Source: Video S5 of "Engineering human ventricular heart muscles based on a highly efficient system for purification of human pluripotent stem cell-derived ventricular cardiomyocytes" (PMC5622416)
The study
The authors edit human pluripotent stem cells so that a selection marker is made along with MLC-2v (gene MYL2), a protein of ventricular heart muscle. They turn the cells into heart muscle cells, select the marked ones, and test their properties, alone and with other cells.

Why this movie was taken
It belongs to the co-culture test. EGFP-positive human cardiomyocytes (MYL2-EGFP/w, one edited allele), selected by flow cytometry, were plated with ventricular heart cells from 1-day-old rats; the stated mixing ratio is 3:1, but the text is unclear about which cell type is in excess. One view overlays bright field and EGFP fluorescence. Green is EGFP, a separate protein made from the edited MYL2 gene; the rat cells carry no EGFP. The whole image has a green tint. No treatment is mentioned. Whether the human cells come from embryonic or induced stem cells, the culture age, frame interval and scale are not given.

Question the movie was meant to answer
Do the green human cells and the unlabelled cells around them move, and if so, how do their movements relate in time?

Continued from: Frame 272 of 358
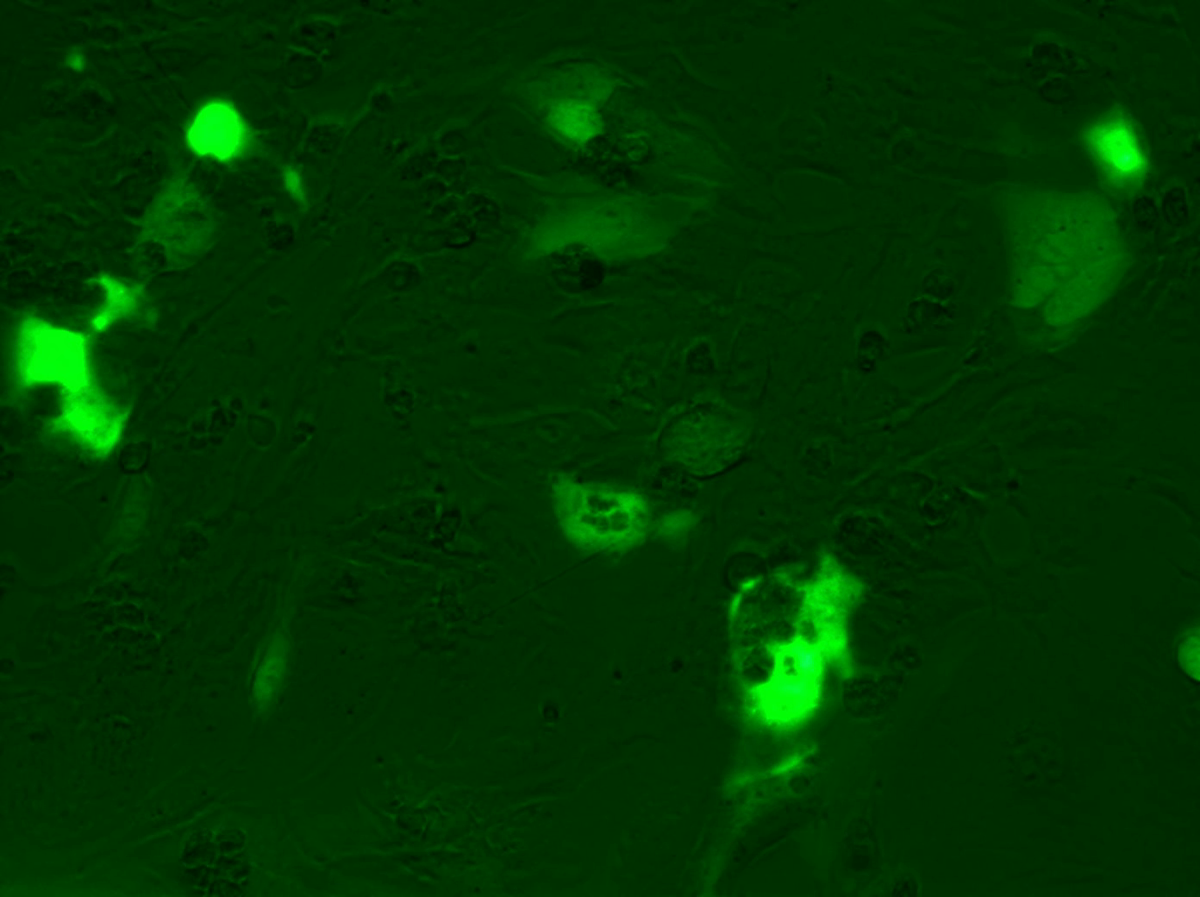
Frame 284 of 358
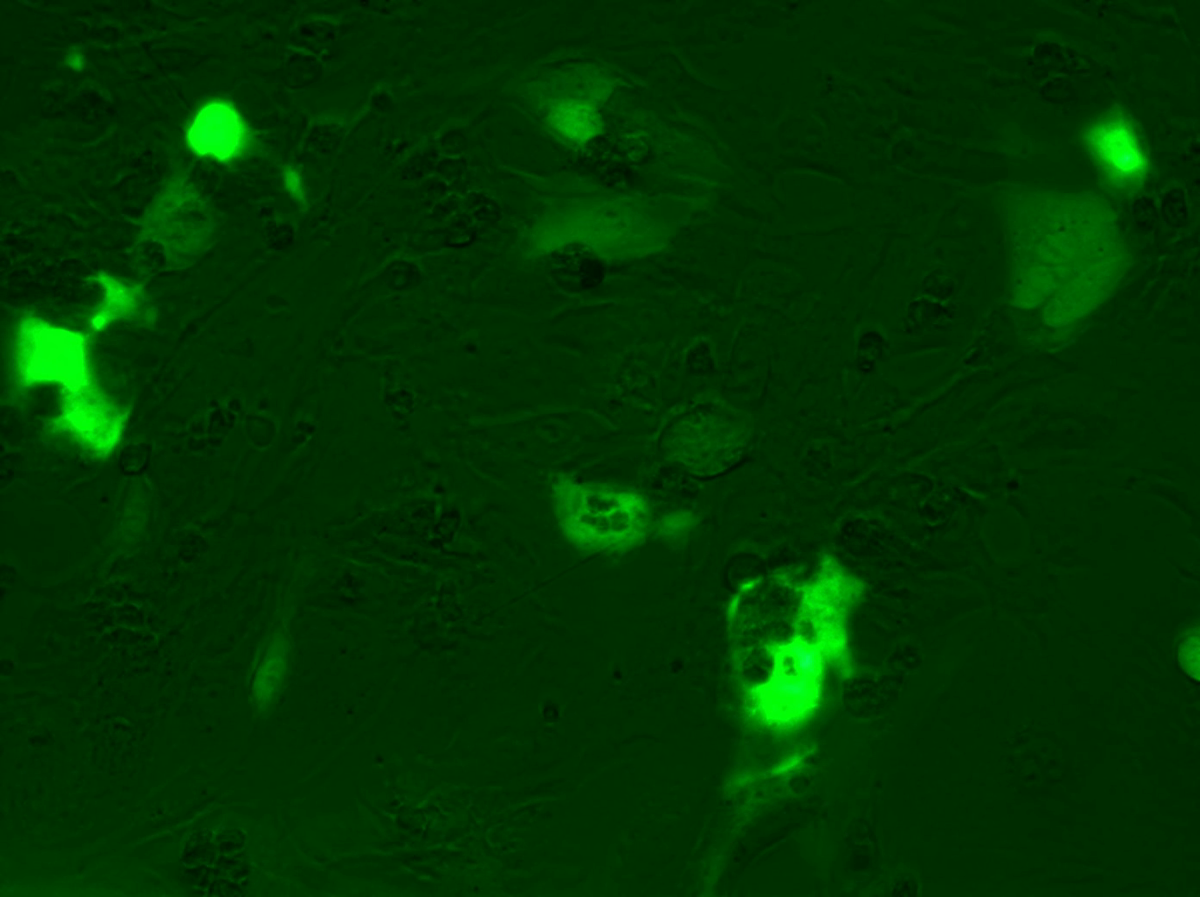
The contraction that had barely begun becomes full. The slight displacement seen at frame 272 holds to frame 283, and at frame 284 both the human cardiomyocytes and the unlabelled layer are at about full amplitude. In the chain with the block-shaped human cell, the star-shaped cell is drawn toward the granular layer behind it and the faint, spread cell above is pulled the same way, while the unlabelled granular layer below the chain shortens in the opposite sense. The patch above the bright cluster also converges.

The small shift at frame 272 was therefore probably an early stage of this beat. Having both an early and a late stage of one contraction shows that human and unlabelled cells rise together, without one finishing before the other begins. The spacing from the previous contraction is once more about 50 frames. Regular recurrence favours a common pacemaker; it does not locate that pacemaker in rat or human cells.

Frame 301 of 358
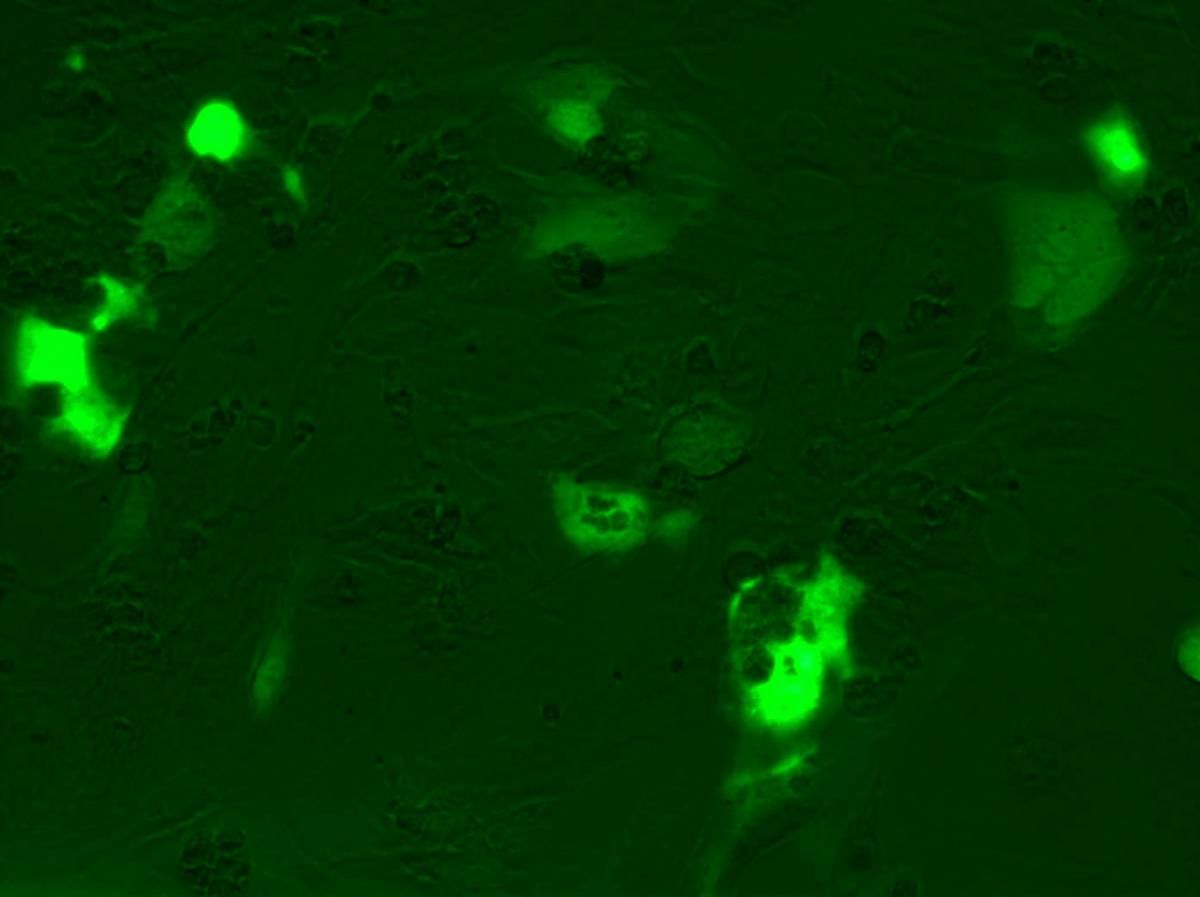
The culture holds its contraction and then relaxes by more than half. Human and unlabelled cells remain at full displacement to frame 297. At frame 298 both fall back together, and at frame 301 about two fifths of the average displacement is left. The star-shaped human cell beside the block-shaped one has given back about four fifths of its excursion and the large flat human cell about the same, while most of the unlabelled layer keeps roughly two fifths or more. The granules bordering the star-shaped cell keep over half.

This repeats the earlier pattern, in which some human cells lead in relaxation. Sharing a beat while relaxing at different rates would fit human and rat cells each contracting with their own calcium handling after a common trigger. Passive human cells springing home against a stiff dish would give a similar result, so the pattern is suggestive only. EGFP stays steady.

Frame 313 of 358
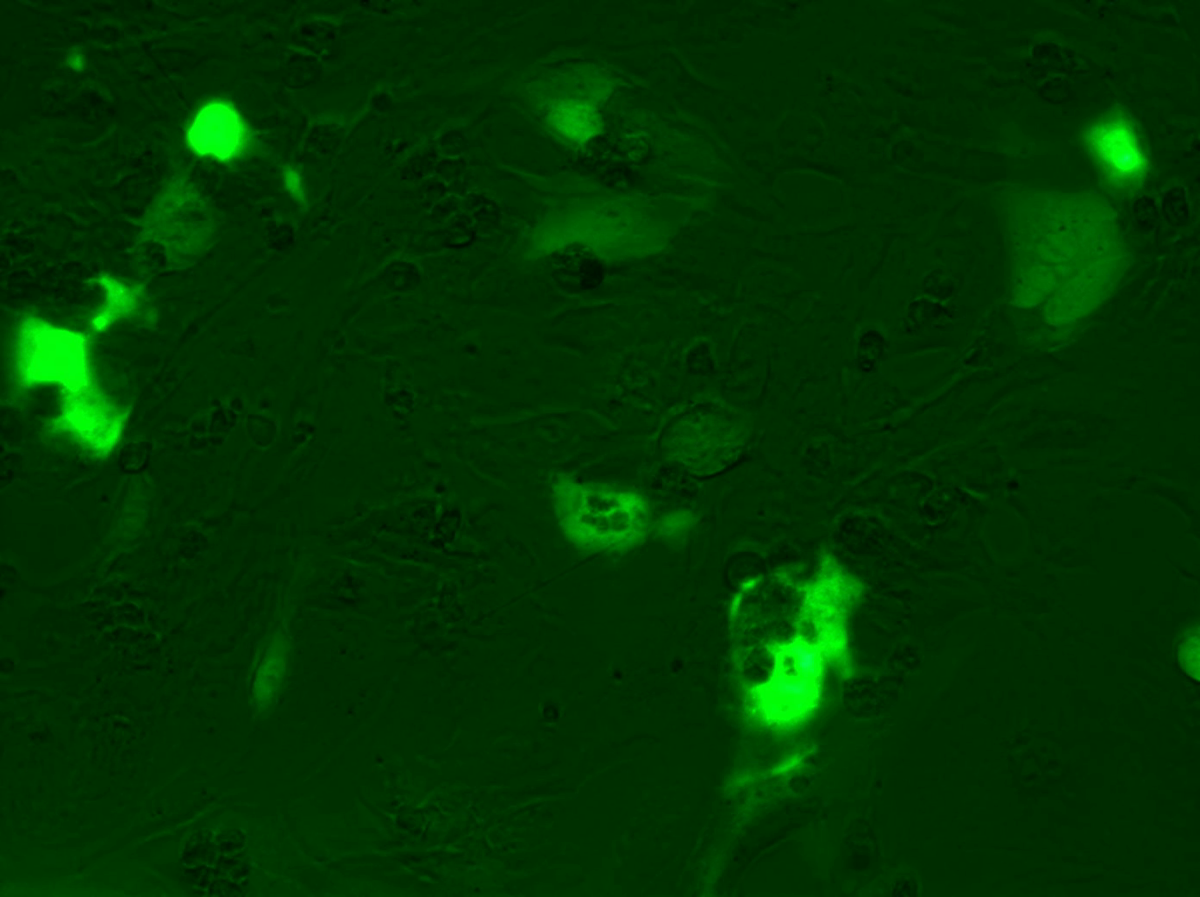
The culture completes relaxation and rests. Human and unlabelled cells are still partly displaced to frame 309; at frame 310 both return to resting positions and they hold them at frame 313. The unlabelled layer above the bright cluster and the granular layer beside the human chain make the larger final recoil, because most human cells had already come nearly home. The faintly fluorescent rounded cell moves back only slightly, and the human cell with EGFP-excluding areas remains almost motionless, as it has in every beat.

Both populations now probably carry little active force, with length set by adhesions and passive elasticity. The beats seen so far return to the same resting positions, so the cells stay attached and the movement is fully reversible. Human and unlabelled cells reach rest by the same step, although the human cells got most of the way earlier; with the picture renewed only about every 12 frames, the actual delay cannot be measured within one beat.

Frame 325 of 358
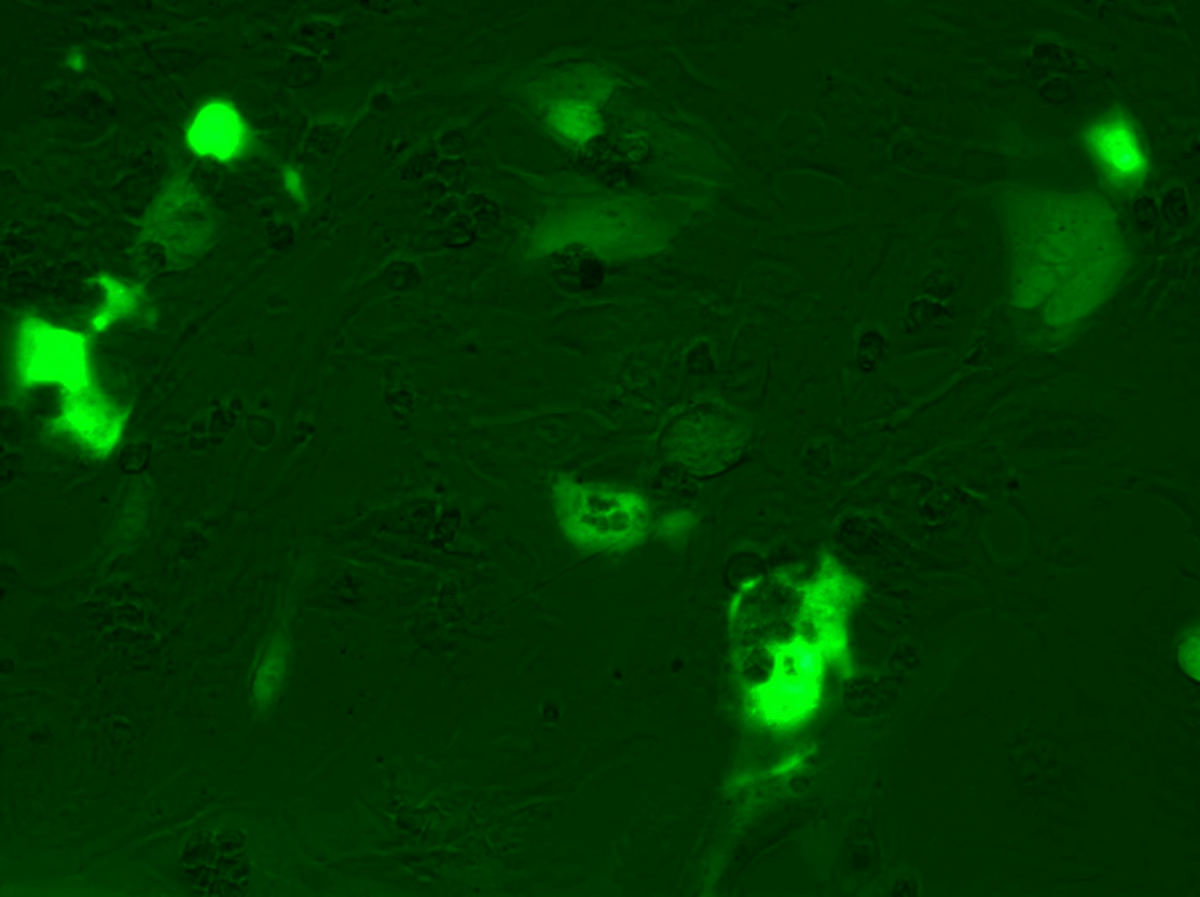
The culture rests and then starts another contraction. Both populations hold still to frame 321. At frame 322 they move by about a quarter of a full beat, in the contraction direction and at all the usual sites: the unlabelled layer above the bright cluster begins to draw in, the rounded human cell moves toward it, the cluster's rim swings outward, and the notched border of the large flat human cell shifts. The fibre-like strands between the cluster and the flat cell hardly move, so they are not transmitting a strong pull from one to the other.

This is the clearest view yet of an early contraction. The human cells have covered about a quarter to a third of their excursion and the unlabelled patches a similar share. Excitation and force thus rise in near step across the two populations. That is expected if all share one electrical trigger, and also if human cells are attached directly to contracting neighbours; only the long-range pull through the strands is made unlikely.

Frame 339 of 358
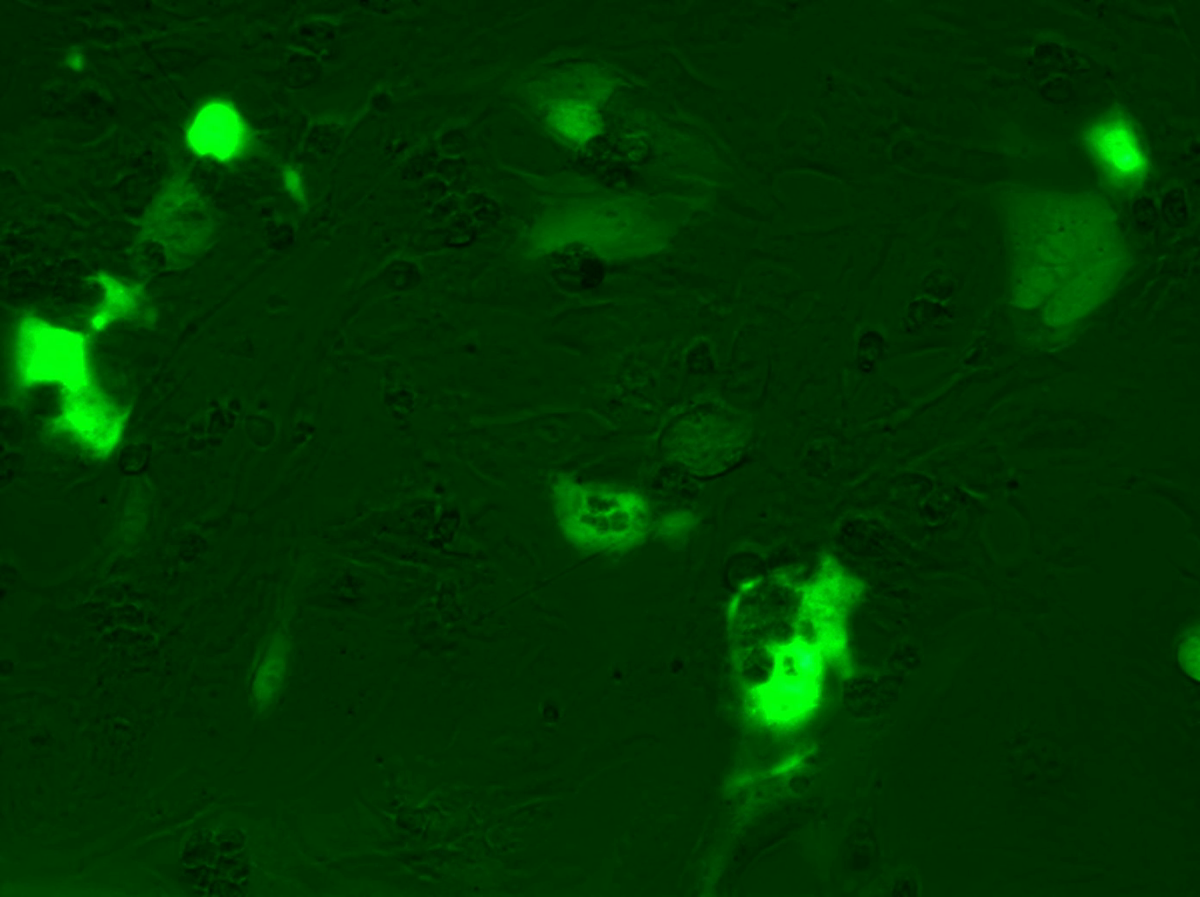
The contraction develops to full strength. The early displacement lasts to frame 335, and at frame 336 human and unlabelled cells are both at about full amplitude, where they stay at frame 339. The bright cluster's pointed upper edge is pressed downward as the unlabelled layer above it converges, the dark body beneath the flat human cell is lifted toward its host, and in the chain the star-shaped human cell is drawn toward the granular layer behind it. The bright round cell at the top of the chain and the tail of the cluster do not take part.

Sarcomeres are therefore probably at or near their shortest in the active patches. The unlabelled foci lose a few per cent of local area, while the human cells that move are mainly shifted, tilted or reshaped. Human cells can thus be followed as part of the beating layer, but their own contribution to its force cannot be separated from what their neighbours do to them.

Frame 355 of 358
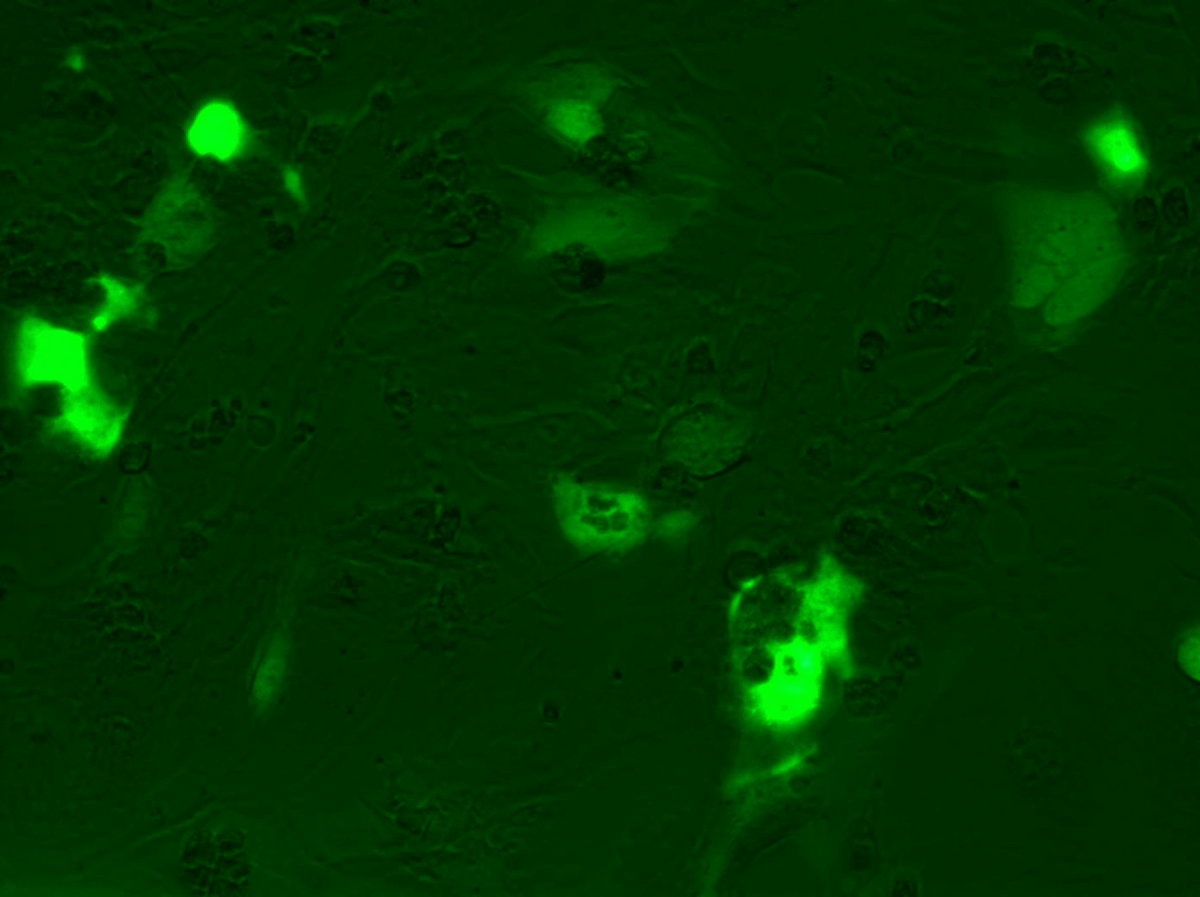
The culture relaxes from the last contraction and is nearly at rest when this interval ends. Both populations stay fully displaced to frame 346. At frame 347 they recoil together, and at frame 355 about three tenths of the average displacement remains. The large flat human cell and the cluster's rim are essentially home and the star-shaped human cell is nearly so, while the unlabelled layer above the cluster keeps about a third of its displacement and some of the granular layer about half.

Across the movie both populations have now been seen contracted in eight beats, the first already under way at the start, with onsets about every 50 frames. At each beat human and unlabelled cells begin in the same step, and several human cells release somewhat earlier than many unlabelled ones. This answers the question of movement: both kinds of cell move, in one common rhythm. A shared electrical trigger is the simplest reading, but mechanical pulling of human cells by neighbours is not excluded, and steady EGFP cannot decide, because it reports MYL2 expression rather than excitation.

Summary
EGFP marks human cells expressing the edited MYL2 gene; it reports neither calcium nor force. In heart muscle generally, calcium drives shortening, gap junctions share excitation and adhesions transmit force. Here, human cells lie singly or in small groups within an unlabelled layer that is probably mostly rat. EGFP pattern and resting positions barely change, but the culture beats throughout. Human and unlabelled cells are displaced together in frames 1–8, 34–58, 85–109, 134–159, 185–208, 234–258, 284–309 and from 336, and lie at or close to rest between. Onsets recur about every 50 frames. At each beat the unlabelled layer draws together at several separate foci, losing about 1.5–3.5% of local area, and nearby human cells shift, typically by about one hundredth of a cell width. Several human cells, such as the bright round cell in the chain and the spindle-shaped one, hardly move.

The kymograph's two levels at the star-shaped human cell are the contracted and relaxed states. The flat steps arise because each recorded picture is held for 12–13 frames, so a beat is sampled only about four times.

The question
Both the human cells and the unlabelled cells around them move, and in one common rhythm: every contraction and relaxation involves both populations, with no beat seen in one alone. Because successive beats are caught at slightly different stages, their course can be pieced together if the rhythm is steady. Half-rise then agrees to within about three frames among all moving regions, out of a beat of roughly 50. Relaxation differs more: human regions reach half-release on average about two frames before unlabelled ones, with overlap. Contraction appears somewhat quicker than relaxation, as in single human stem cell-derived cardiomyocytes (PMC3984432). No rate in seconds can be given, and a faster true rhythm hidden by sparse sampling is not excluded.

Synchrony is therefore shown to the movie's resolution; its cause is not. Foci separated by nearly still ground favour shared electrical excitation within the layer. The moving human cells adjoin contracting patches and show little or no net loss of area, so some may be pulled passively. In other co-cultures, human stem cell-derived and adult rat heart cells kept synchronous calcium signals when contraction was blocked (PMC9970973), so electrical coupling is plausible but untested here.

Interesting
1. Some human cells release earlier than bordering unlabelled ones, most clearly the star-shaped cell beside the block-shaped cell (frames 247–258, 298–309 and 347–355). They may relax faster after a shared trigger, or be stretched passengers springing home. The early release is measured but few cells show it; confidence in active contraction is low to moderate. Calcium or voltage dye with a contraction blocker and a gap junction blocker would separate these.

2. EGFP differs strongly between compact and flattened human cells, and several of the brightest compact cells hardly move while some faint, flat ones do. Brightness may reflect thickness or MYL2 level, and movement may reflect attachment to active neighbours rather than maturity. The difference is clear, its cause is not. Confocal volume measurement with MLC-2v and sarcomere staining, followed by force measurement in the same cells, could test it.

3. The central human cell with persistent EGFP-poor areas stays almost still through all beats. The areas could be vacuoles from stress, or unlabelled cells or debris lying over it, and a stressed cell may have stopped contracting. The areas and the stillness are certain, their link is not. Confocal sections with membrane, lysosome, viability and calcium dyes would help.

